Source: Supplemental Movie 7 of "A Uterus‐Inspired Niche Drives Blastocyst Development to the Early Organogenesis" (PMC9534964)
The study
The authors flush E3.5 blastocysts from ICR mice and culture them outside the mother on a substrate called PDCO, a thin layer of type I collagen gel (7.5 mg/mL, about 46 µm thick) bonded onto silicone (PDMS). It is designed to imitate the stiffness and fibre structure of the mouse uterus. They compare it with other substrates and ask how embryos develop on each.

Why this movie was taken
It is a live record of one embryo on PDCO after approximately 8 days of culture. No genetic modification, stain or fluorescent marker is mentioned for this movie; it appears to be ordinary transmitted light, so colours are not reporters. It is a single view inside a slide with a printed heading; at some point the view is enlarged onto one site. Grey side bars and a mouse pointer belong to the screen recording. Scale bar 0.2 mm in the unenlarged view. No clock is printed, and frame interval and playback speed are not given.

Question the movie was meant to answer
What does the living embryo look like at this stage, and does any part of it move or change during the recording, where, and in what pattern?

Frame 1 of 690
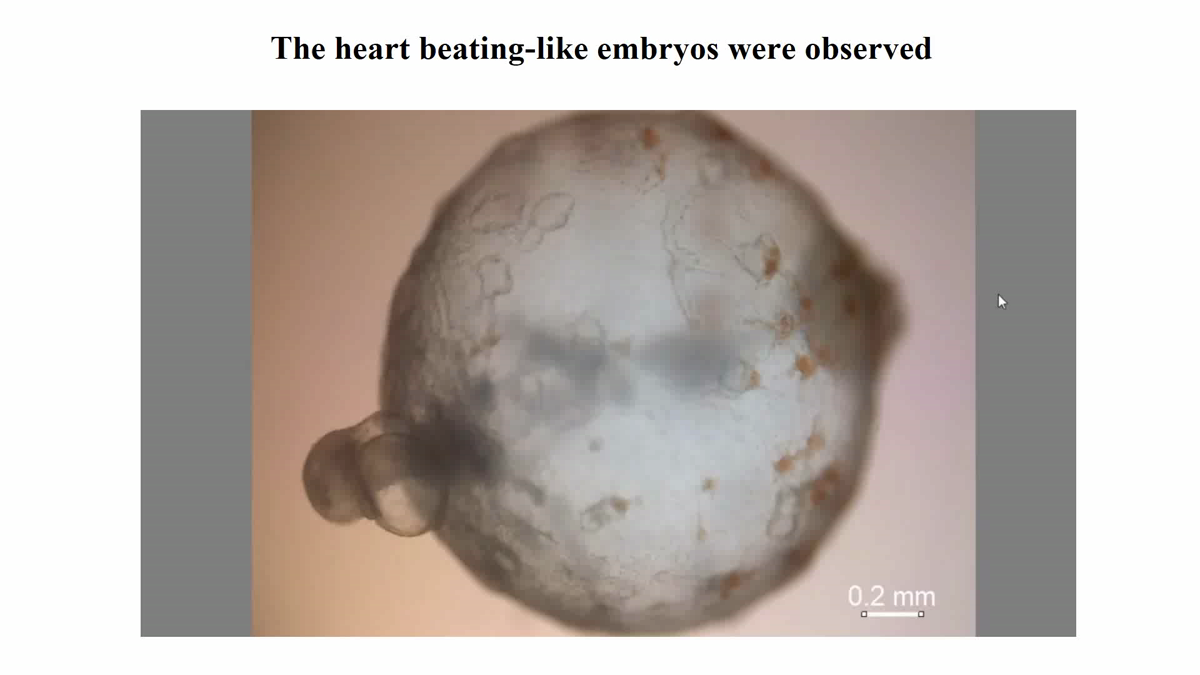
This mouse embryo has spent about eight days outside the mother on collagen, and it now forms a thin-walled, fluid-filled vesicle about 1.7 mm across by the scale bar. A blastocyst this enlarged must have pumped in fluid and added many cells to its wall. The wall resembles a yolk sac, which in the mouse is visceral endoderm lined by mesoderm that makes the first blood and vessels. Without markers, that identity is a guess.

Scattered, naturally light-absorbing clusters, densest on the side with a thick, dark bulge, could be haemoglobin-bearing blood islands, though dying cells or other pigment could look similar. The irregular outlined loops may be vessel-like spaces or folds in the wall. Small vesicles bud from the opposite side beside another dense mass, and blurred masses lie out of focus. No clear body axis or heart is recognizable.

In utero, cardiac mesoderm begins beating around E8, when calcium waves pass between coupled cardiomyocytes and trigger sarcomere shortening. The recording tests whether any tissue here contracts similarly. A still frame cannot show that, and the heading is the authors' interpretation. Rhythmic, repeated shortening confined to one site would support it; movement of the whole vesicle would suggest drift.

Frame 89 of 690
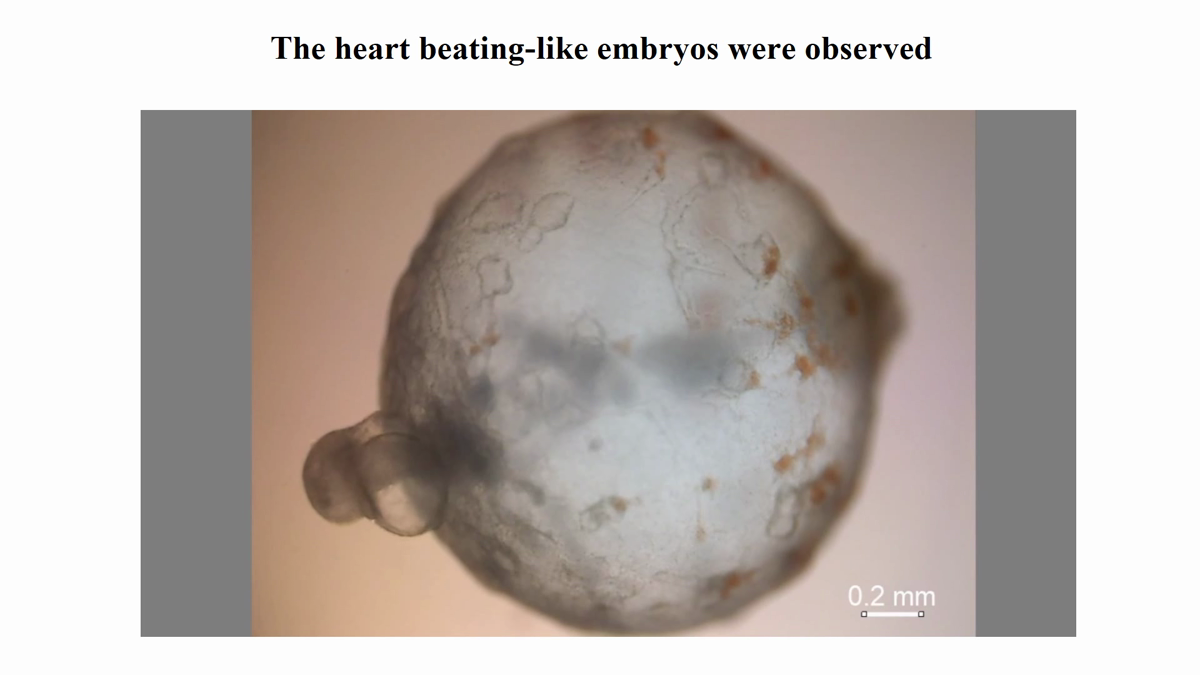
The embryo is beating at one site: the pair of small vesicles contracts and relaxes rhythmically while the main vesicle stays almost still. Frame 1 falls within a beat, and four more begin near frames 21, 43, 65 and 84, one every 21 to 22 frames. In each, the wall between the two vesicles moves toward the clear vesicle's interior, the lower border of that vesicle's darker cap rises by about 10 µm, and the lobe's outer rim moves inward by 2 to 3 µm. Shortening is quick, recovery slower, and a pause follows.

That time course fits coupled contractile cells, probably early cardiomyocytes. In normal embryos the first cardiac foci also contract at a shared rate [PMC5059139]. Without a marker, other contractile mesoderm is possible.

The thick bulge and the light-absorbing clusters shift by less than 1 µm, so this is neither drift nor a wall-wide squeeze. The clusters stay fixed to the wall and are not carried by flow, which fits blood islands without a circulation, but also immobile pigment or dying cells.

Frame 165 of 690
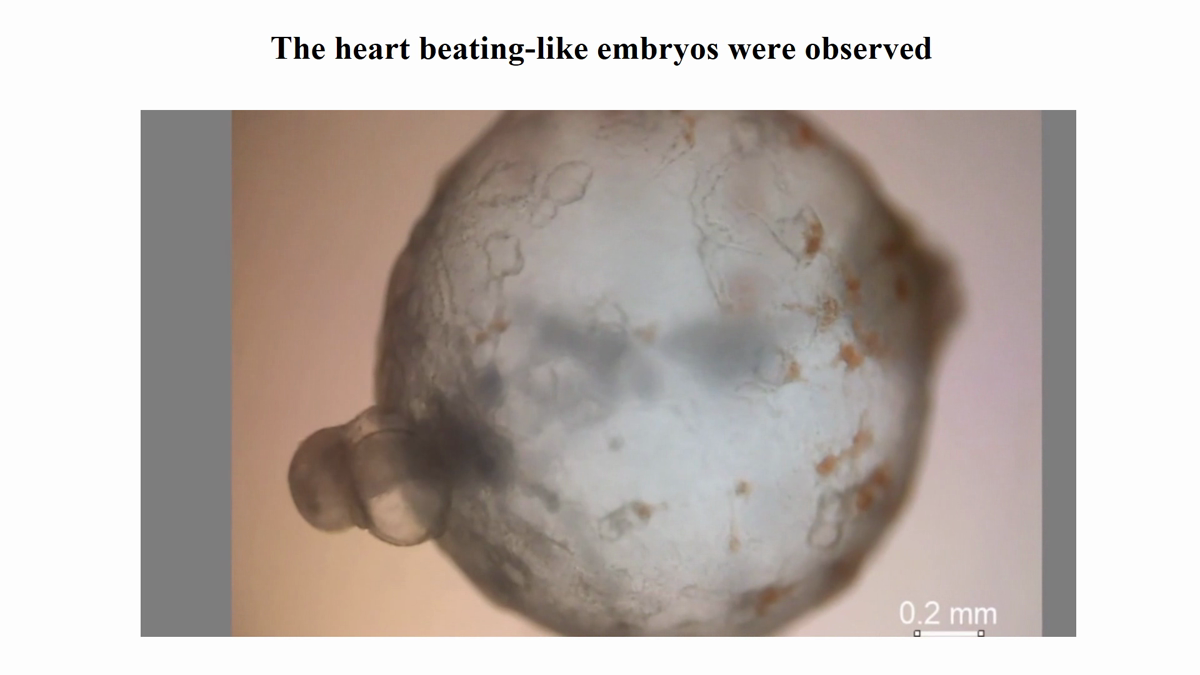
The embryo keeps beating at the small vesicles, with three more contractions beginning near frames 106, 130 and 150, the same spacing as before. Each starts as a quick inward movement of the lobe's rim and of the wall between lobe and clear vesicle. The clear vesicle's darker cap continues to shorten for several frames after the lobe has begun to recover, then relaxes. The steady interval points to one pacemaker-like source driving cells that contract together; random twitches of separate cells would not keep such time.

The main wall, thick bulge and light-absorbing clusters do not beat visibly, and nothing streams through the vessel-like outlines, so the contractions are not seen driving any circulation.

The swelling from about frame 158 is enlargement of the view, since scale bar and tissue grow together. It closes in on the small vesicles, which is where the tissue moves. The dense mass at their base barely shifts, so it may anchor the contracting wall, but its darkness is no evidence that its own cells contract.

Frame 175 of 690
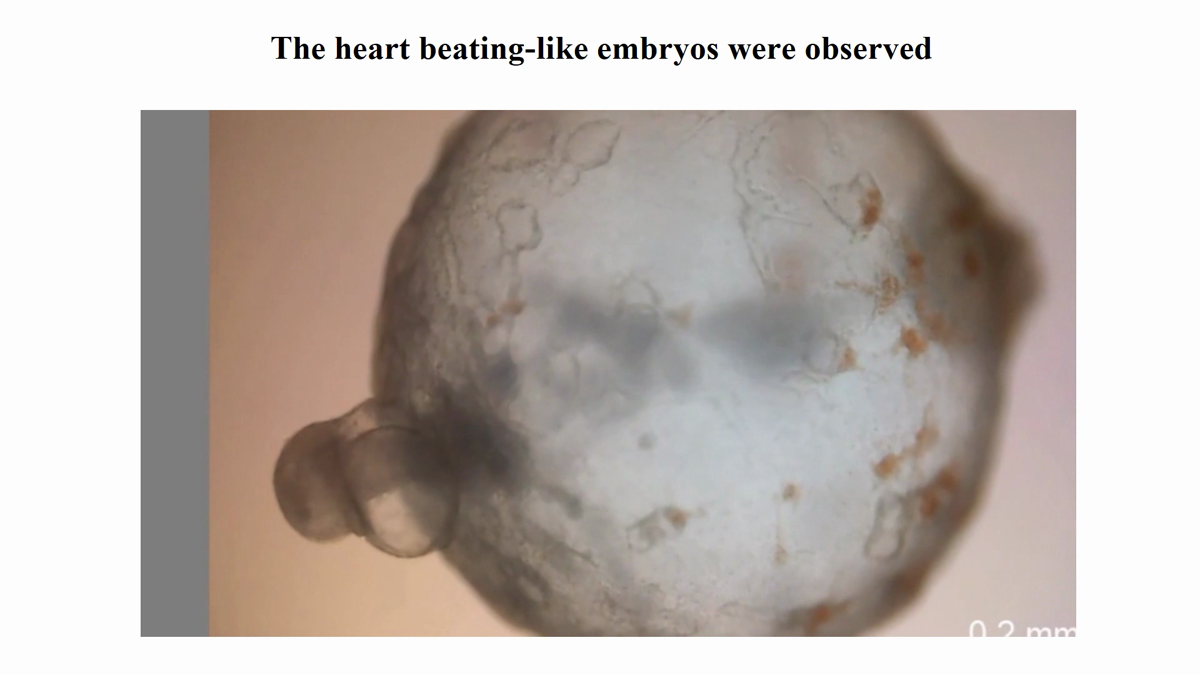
The embryo begins another contraction at the small vesicles in these few frames. Once the shared enlargement of the view, about 1.14-fold, is set aside, the lobe's rim and the wall between it and the clear vesicle start inward near frame 170, and by frame 175 the lower border of the clear vesicle's cap has risen by close to 9 µm. The lobe is already recovering by then while the cap is still shortened, so the two do not move as one rigid piece. Either contraction spreads from one part to the next, or the cap's longer pull is only partly passed on to the lobe.

The dense mass, main wall and thick bulge scale together without a comparable tug.

The larger view shows that several light-absorbing clusters are irregular or drawn into thin strands and keep these shapes. They therefore look embedded in the wall rather than free in the fluid. Blood-forming cells held in cords of early endothelium could look like this, though trapped pigment or cell debris could too.

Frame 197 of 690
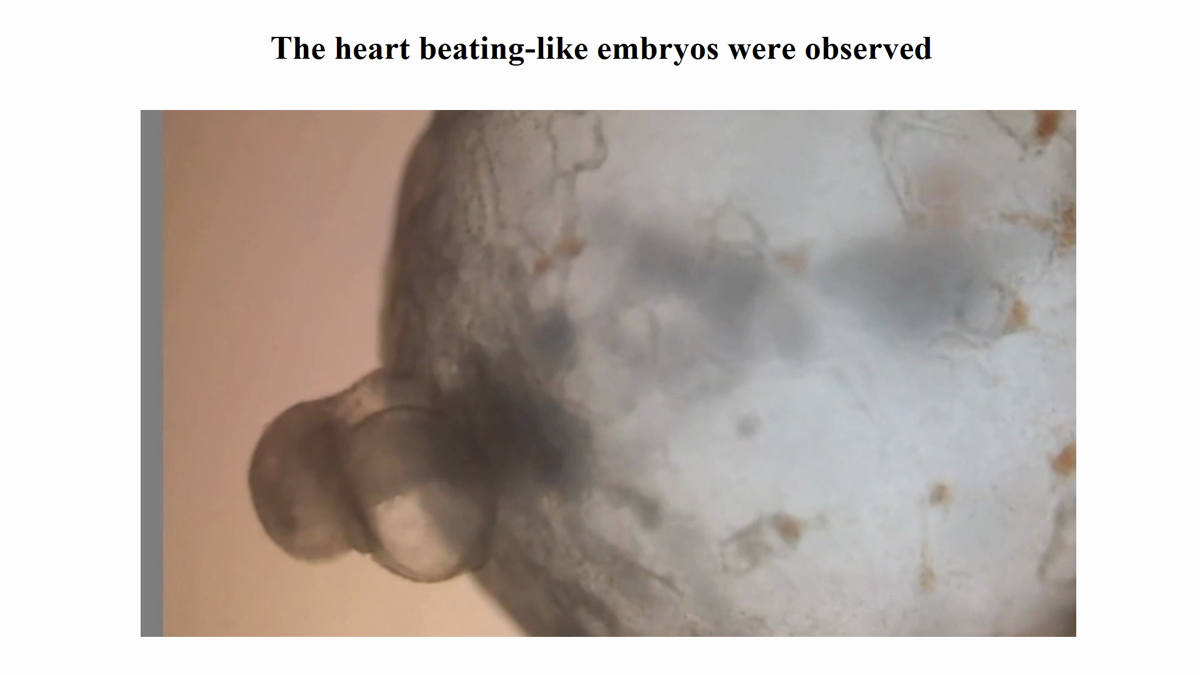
The small vesicles finish relaxing from one contraction and begin the next. The clear vesicle's cap lengthens again between frames 179 and 185, rests, then shortens anew from about frame 190, holding the rhythm of earlier beats. All tissue also spreads apart by about a third as the view enlarges, but the cap moves against its neighbours by about 10 µm beyond that scaling.

The small vesicles differ in structure: the outer lobe is darker and probably thicker-walled or more cellular, while its neighbour combines a darker cap with a thin-rimmed, clear remainder, as an epithelium enclosing fluid would. The larger movement is in the clear vesicle's cap and in the wall it shares with the lobe; the lobe's own outer rim moves less. The lobe's darkness is therefore a poor guide to where the contractile cells lie.

In the main wall, two light-absorbing clusters stay joined by a thin strand of unchanged proportions, supporting attachment to tissue. The thick bulge has left the view.

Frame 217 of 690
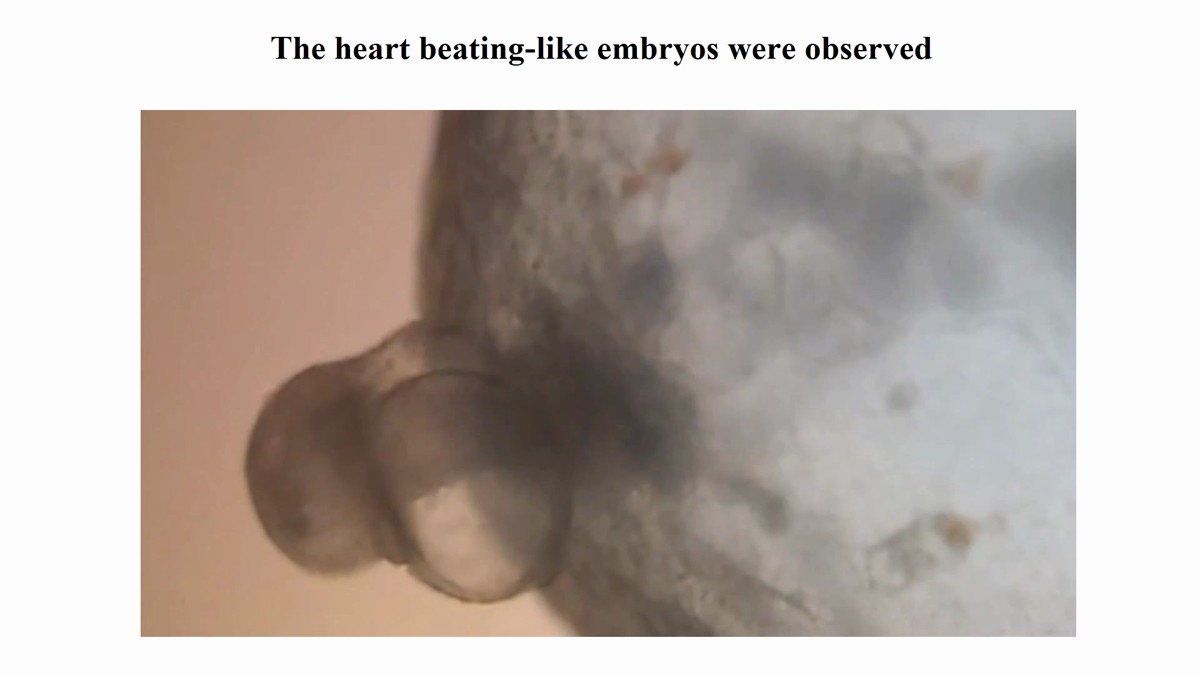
The small vesicles relax and then contract again, with the next beat beginning near frame 214 and the clear vesicle's cap close to fully shortened at frame 217. The paired vesicles, dense mass and wall clusters also grow by about 1.3 as the view enlarges. Apart from that scaling, the cap's lower border and the wall shared with the lobe move against the main wall, while the dense mass and the wall beside it do not keep pace.

The clear vesicle partly overlaps the main wall, whose edge shows through it as an oblique line, and on the far side of that line some darkness comes from the dense mass behind. The part of the cap outside the main wall moves with each beat independently of that wall, so it probably belongs to the vesicle or to tissue lying directly against it. A thickened patch of contractile cells there would explain the movement.

The dense mass sends a short dark extension along the main wall, perhaps a cord or fold of cells, which stays still.

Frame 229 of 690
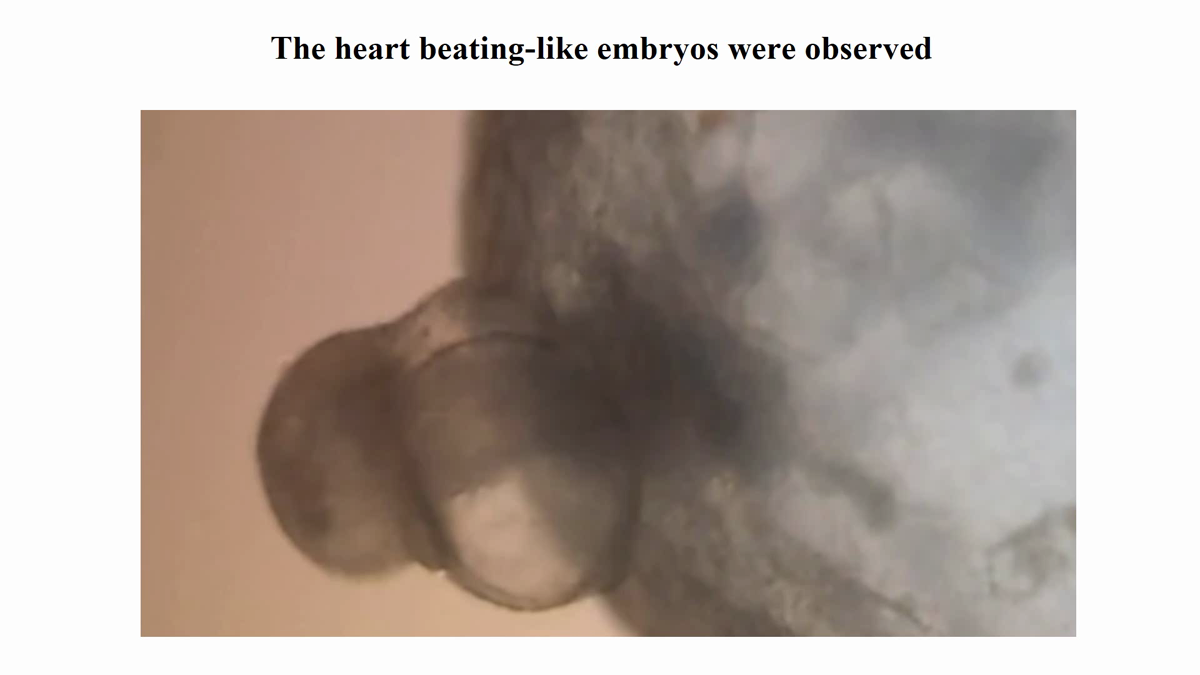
The small vesicles are relaxing and then resting between beats. With the shared enlargement of about 1.18 set aside, the clear vesicle's cap returns from nearly full shortening at frame 217 to its resting length by about frame 227, more slowly than it shortened. Active shortening followed by slower elastic recoil would give that asymmetry: as the contractile cells let go, fluid pressure probably stretches the wall back. The rims stay smooth throughout, so the vesicle neither collapses nor visibly leaks.

A pale, smooth-surfaced bridge runs behind the clear vesicle from the outer lobe to the main wall. The lobe may therefore be continuous with the embryo wall, rather than a separate bubble resting on it, though overlapping outlines could suggest a connection that is not there.

The enlargement now centres in the medium just outside the outer lobe, so its centre does not mark the active tissue; the tissue's own movement does.

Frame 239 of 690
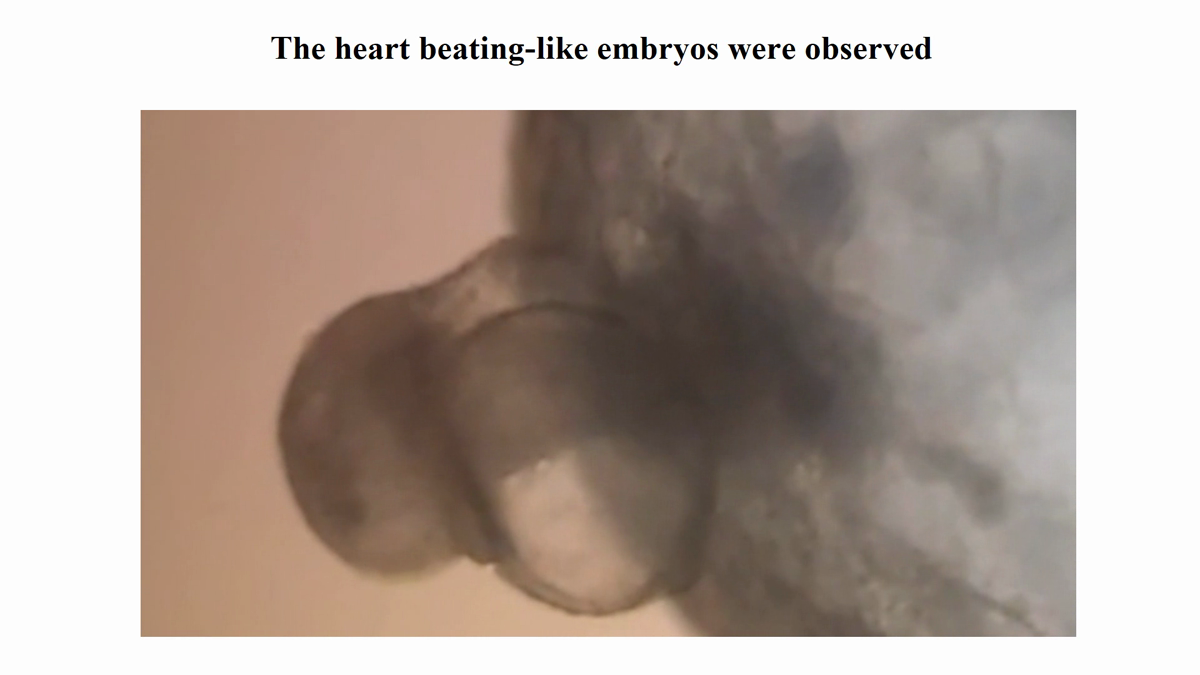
The small vesicles contract again. A beat begins near frame 235, and by frame 239 the clear vesicle's cap has shortened and the wall it shares with the lobe has moved toward the clear vesicle's interior. All tissue also enlarges by about 1.14 with the view, but the main wall shows no matching movement of its own. The dense mass looks broader and more uniformly dark, but its surroundings blur too, so this is not evidence that its cells contract.

The shaded part of the clear vesicle ends partly at an oblique line that runs on into the edge of the main wall below it, so there the vesicle is thin and the main wall is seen through it. The rest of the cap is different: its border moves with each beat, as thicker, contractile wall would. The thin, clear part of the vesicle is probably passive and stretched by that cap. The darker patch in the outer lobe stays attached to it.

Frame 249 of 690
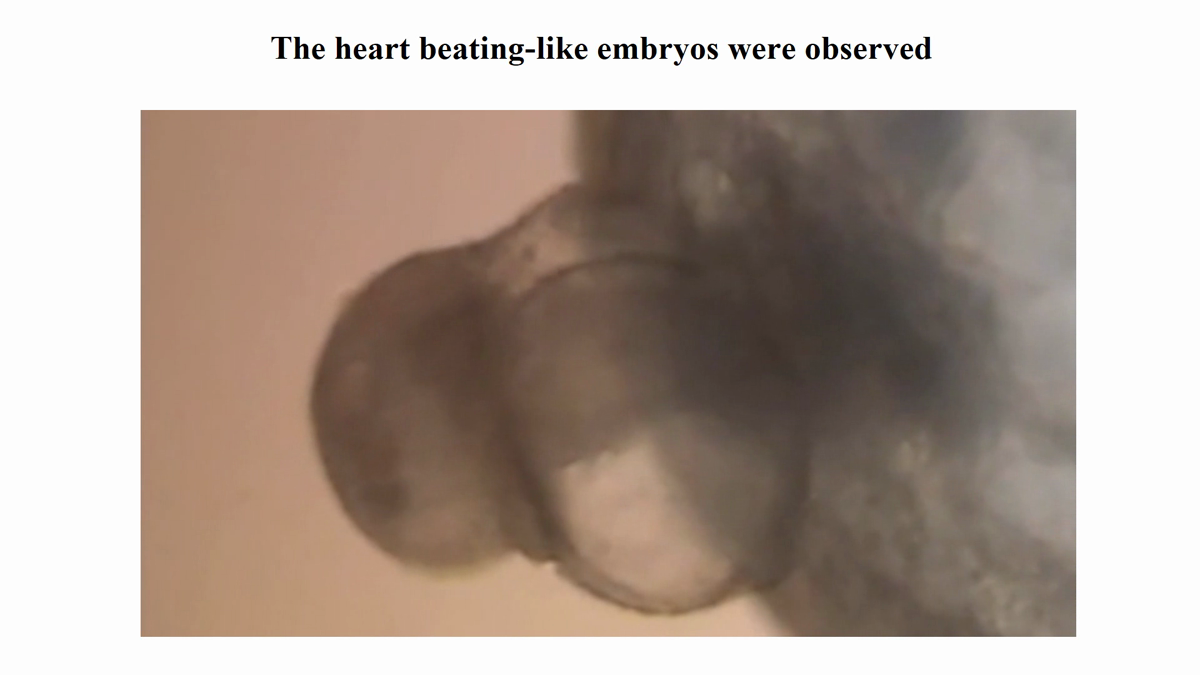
The small vesicles relax after their last beat: the clear vesicle's cap lengthens back to its resting size between frames 239 and about 247, while all tissue enlarges by about 1.14 with the view. The enlargement itself comes in uneven steps shared by everything, whereas the relaxation moves the cap's border against the main wall.

The pale bridge now looks like a thin, translucent sheet. It darkens along a line that continues the main wall's edge, as expected if that wall is seen through it. I would therefore adjust my earlier reading: the bridge probably overlaps the wall and attaches further in, nearer the dense mass, rather than joining at the visible edge. The clear vesicle's rim can likewise be followed a short way across the dense mass.

Both outgrowths may thus share a base there, which would help hold them in place as the cap pulls. That attachment remains a guess.

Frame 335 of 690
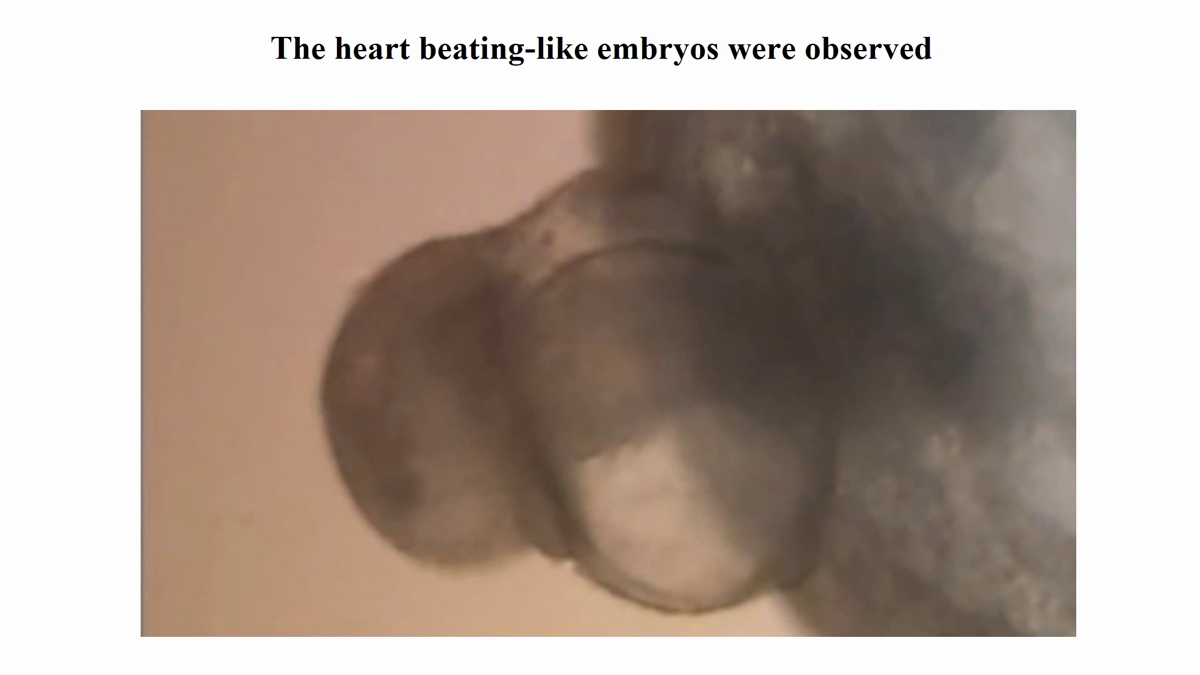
The embryo beats four times in this interval, and the close view, steady from about frame 255, shows how the site contracts. Beats begin near frames 255, 276, 297 and 320. In each, the clear vesicle's cap shortens from both ends: the rim at its top drops by 4 to 6 µm within about two frames, and its lower border rises by about 13 µm over four to six frames, a shortening of roughly 8 percent. The wall shared with the lobe moves 6 to 9 µm toward the clear vesicle's interior, while the rim facing the main vesicle stays put.

The vesicle's lower edge bulges outward by 1 to 2 µm, as trapped fluid would if squeezed from above. The lobe's outer rim is drawn inward by 2 to 3 µm and returns first.

The cap then relaxes over six to eight frames and pauses. Local shortening with opposing wall movements cannot be drift. It fits a patch of coupled cardiomyocyte-like cells in or against the cap, though nothing here identifies the cell type.

